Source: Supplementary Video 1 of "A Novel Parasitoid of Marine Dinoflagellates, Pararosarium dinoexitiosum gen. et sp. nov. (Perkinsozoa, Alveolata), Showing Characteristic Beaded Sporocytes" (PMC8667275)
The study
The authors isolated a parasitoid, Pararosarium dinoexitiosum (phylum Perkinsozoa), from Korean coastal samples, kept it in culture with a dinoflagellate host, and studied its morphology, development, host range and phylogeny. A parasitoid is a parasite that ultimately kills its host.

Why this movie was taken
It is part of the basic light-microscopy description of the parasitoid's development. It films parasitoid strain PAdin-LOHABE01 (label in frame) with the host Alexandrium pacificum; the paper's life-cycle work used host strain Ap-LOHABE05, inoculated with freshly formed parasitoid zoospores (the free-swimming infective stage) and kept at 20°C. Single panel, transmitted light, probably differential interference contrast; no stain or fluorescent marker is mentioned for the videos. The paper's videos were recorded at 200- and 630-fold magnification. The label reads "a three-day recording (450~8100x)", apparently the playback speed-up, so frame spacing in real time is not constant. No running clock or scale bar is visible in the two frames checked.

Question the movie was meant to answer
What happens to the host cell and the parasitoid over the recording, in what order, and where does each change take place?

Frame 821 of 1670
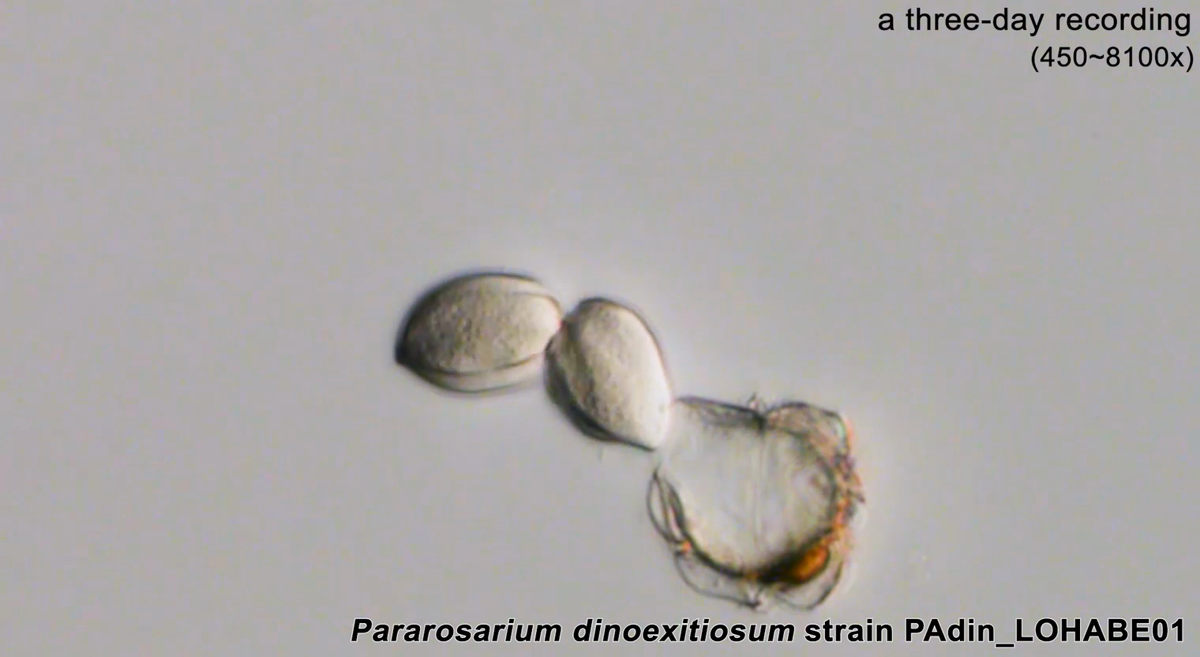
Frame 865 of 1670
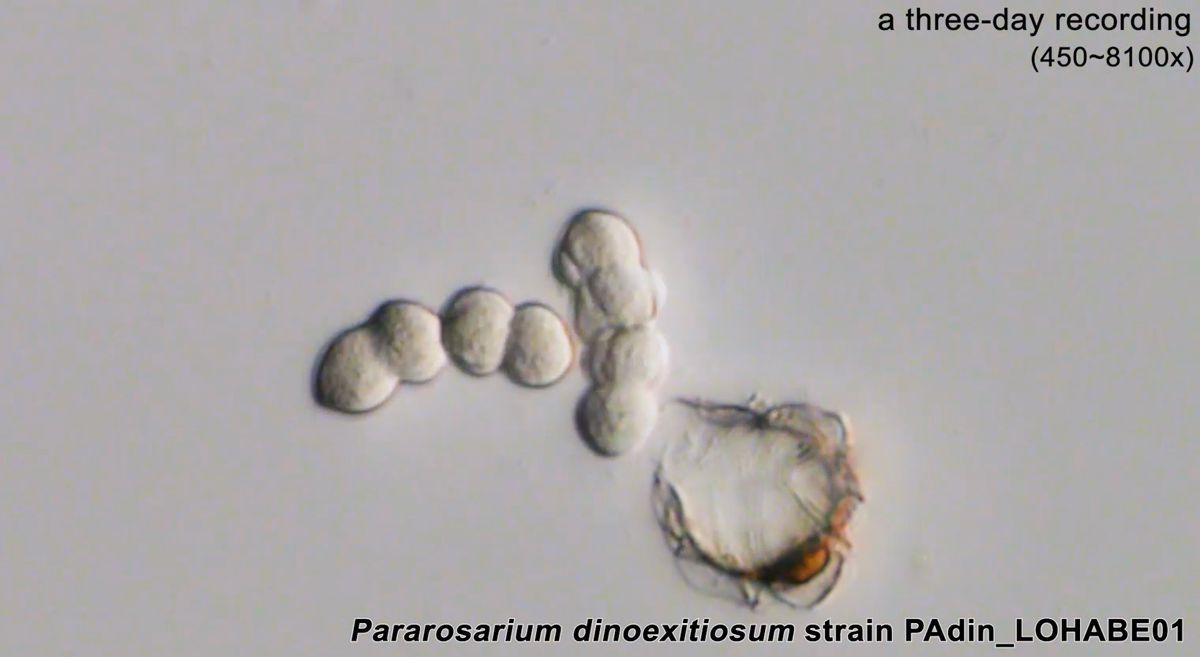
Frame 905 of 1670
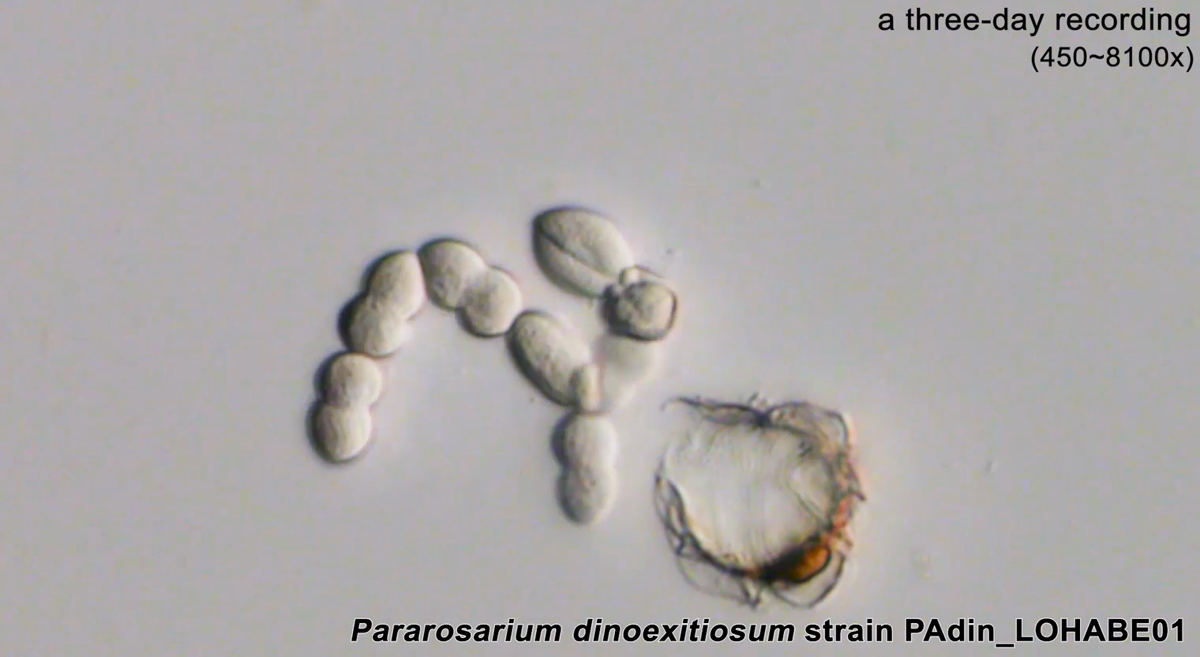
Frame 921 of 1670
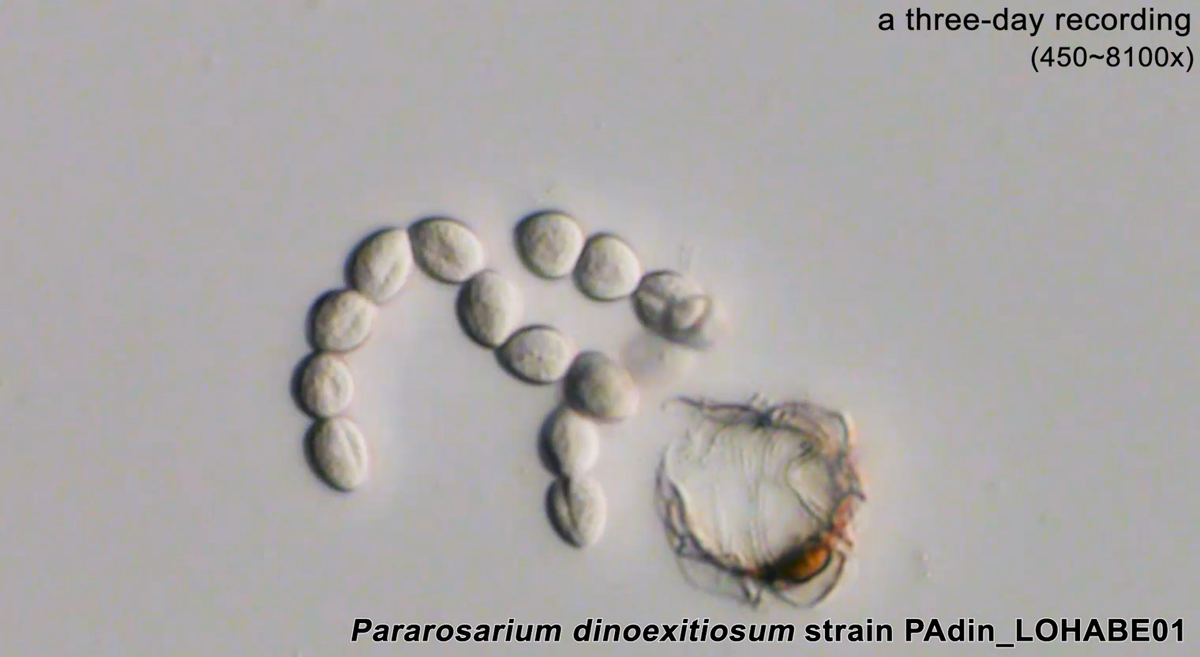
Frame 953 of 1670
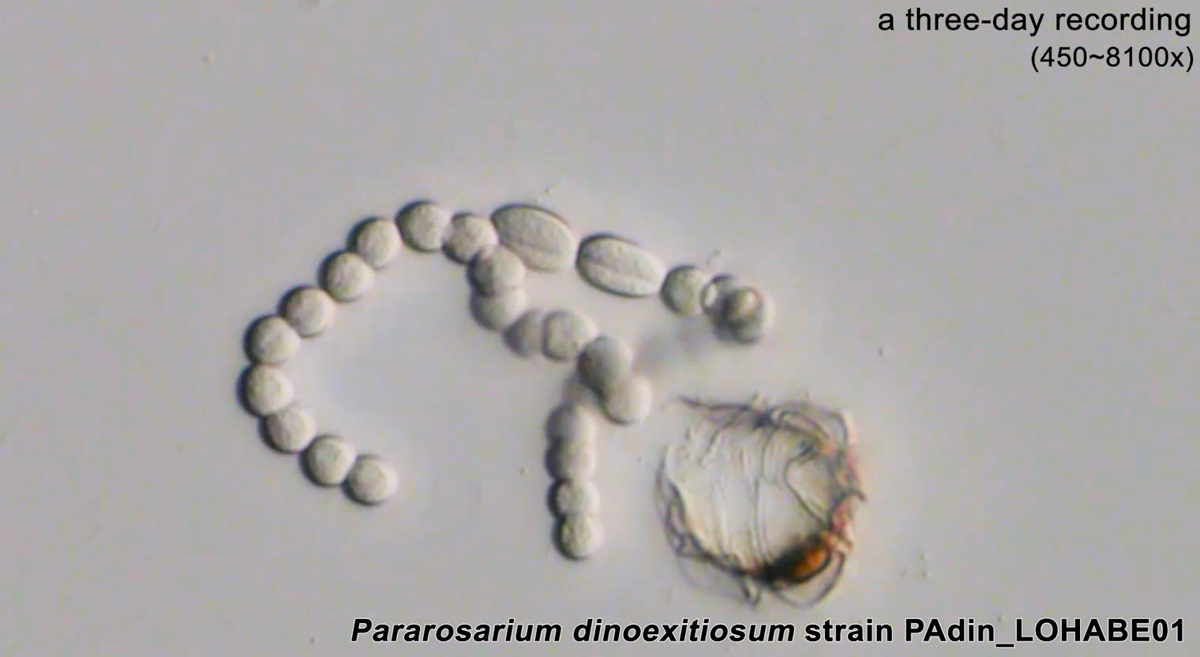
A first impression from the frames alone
Fission always runs across the long axis, giving linear strands that do not visibly branch. Seen: daughters elongate into lenses with a lengthwise groove, then become end-to-end beads, from the two-cell pair to chains of hundreds. Established: many perkinsozoans partition inside a walled sporangium attached to or within host remains. Inference: each daughter re-forms its axis in line with its parent's, so some cortical polarity, perhaps set by the old tip contacts, must pass through about eight rounds. One misoriented division should leave a side branch, and the crossings I can trace look like overlaps. The groove appears before each fission that can be followed and may mark a cell-cycle stage.

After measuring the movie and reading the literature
Parasite strings divide lengthwise, probably in two strands
In all 24 divisions that could be followed by eye, a cell of this plankton parasite stretched into a lens and was pinched across its long axis to lengthen a string of beads, as the source paper already describes; this one colony is best read as two unbranched strings lying across each other.

Three tests the claim needs could not be made: following every crossing in depth, labelling the division apparatus, and repeating the observation in a second movie. What follows concerns one colony, up to 32 cells.

The parasitoid leaves its host's shell as one round cell and divides repeatedly in open water. The first reader proposed that every division runs across the long axis, that the colony does not branch, and that an axis is handed down for about eight rounds.

The division geometry is real. Each daughter rounds up, stretches into a pointed lens with a lengthwise groove, and is pinched across the middle. Of 30 fissions between 2 and 32 cells, 24 could be followed, and all 24 went this way. In six with usable outlines, lens and sister axes agreed within 10 degrees. A repeat at the 16-cell stage gave scattered values, up to 37 degrees for a properly outlined cell and 70 for a false outline, because outlines failed and the string swung between frames; there the evidence is visual. Beyond about 64 cells nothing can be traced singly, so 'always' is an extrapolation.

The topology needed correcting. From frame 877 three arms meet at one point, which looks like a branch. But the left arm has 8 cells when the colony should have 16, and 16 when it should have 32, each time ending freely over the junction. With four free ends, the best reading is two unbranched strings, one from each founder. I put this at about 80%: the parting itself is not resolved, the strands still touch at frames 838-856, and the right string was not fully counted.

The polarity inference is untested. The founders elongated about 53 and 32 degrees away from the first division axis, so axes are not simply copied; cells are hinged at their tips. Dividing across the long axis and staying tip-linked makes a string without memory. Cells with one free tip also divide in line, so contact at both ends is unnecessary.

The source paper already reports the core: groove, perpendicular furrow, 8-9 repeats, string of beads, shown in Figs 1-3 and drawn as one string in Fig 8. Figs 6, 7 and 9 add nothing on division axis. Chains of sporocytes are also known in Euduboscquella, as PMC8375308 says. What remains is small: a count, six angles, and a probable early parting in one colony.

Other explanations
1. True branch, or a persistent sideways link between the strands. For: three arms meet at one point at frames 877-952 and the strands remain in contact. Against: 8 and 16 counts with a free last cell, terminal cell shifting against its neighbour, 59 to 71 px over frames 919-946 (hand-placed points; small, and partly due to elongation). About 18%.
2. Shape rule: the cell divides across whatever axis it elongated on, with no inherited polarity. For: good agreement with the lens axis, 32-53 degree turns from the parent axis. Against: does not explain why old contacts sit near tips. About 55% as sufficient mechanism; untested.
3. Inherited cortical axis in the groove or flagellar apparatus. For: the paper shows flagella sprouting from the groove before the last division. Against: no label; groove not seen in many freshly rounded cells. About 35%; untested.
4. Side-by-side sisters straightened afterwards. Against: 0 of 24; furrows are across the lens from the start. About 2%.
5. Edit artefact. The cross-fade to a second host is near frame 601, before the interval; viewed frames 763-964 are continuous in position. About 1%.

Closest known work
Nearest: PMC8667275, the source (opened by passages, figures viewed). Same: groove, perpendicular furrow, repeated fission, linear string; it also notes that beaded sporocytes are common in Euduboscquella (citing Coats and Bachvaroff 2013, not opened). Left as new: a fission count, an angle check on 6 fissions, and the two-strand reading of this one colony. PMC8375308 (opened by passages): sporocytes of Euduboscquella cachoni formed by successive divisions are arranged in chains; same pattern in another group, no axis analysis in the passages read. PMC5609580 (Dinovorax, Snorkelia): seen in search only, not opened.

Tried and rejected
I first read the junction at frames 877-952 as a true branch; counting the left strand (8, then 16, last one free) reversed this. Watershed failed on overlapping right-hand cells and on the 16-cell stage (an earlier version, a check, crashed), so those angles are reported as failed, not as support. The first numbered overlay was misplaced by a scale error and redone. A close view for a gap at the founder link was inconclusive. Tests needed but impossible here: z-stack tracing of each crossing, labels for spindle and groove, severing a contact, a second movie. Searches for Euduboscquella chains, later Pararosarium work and axis inheritance in chain-forming protists found no closer open paper.

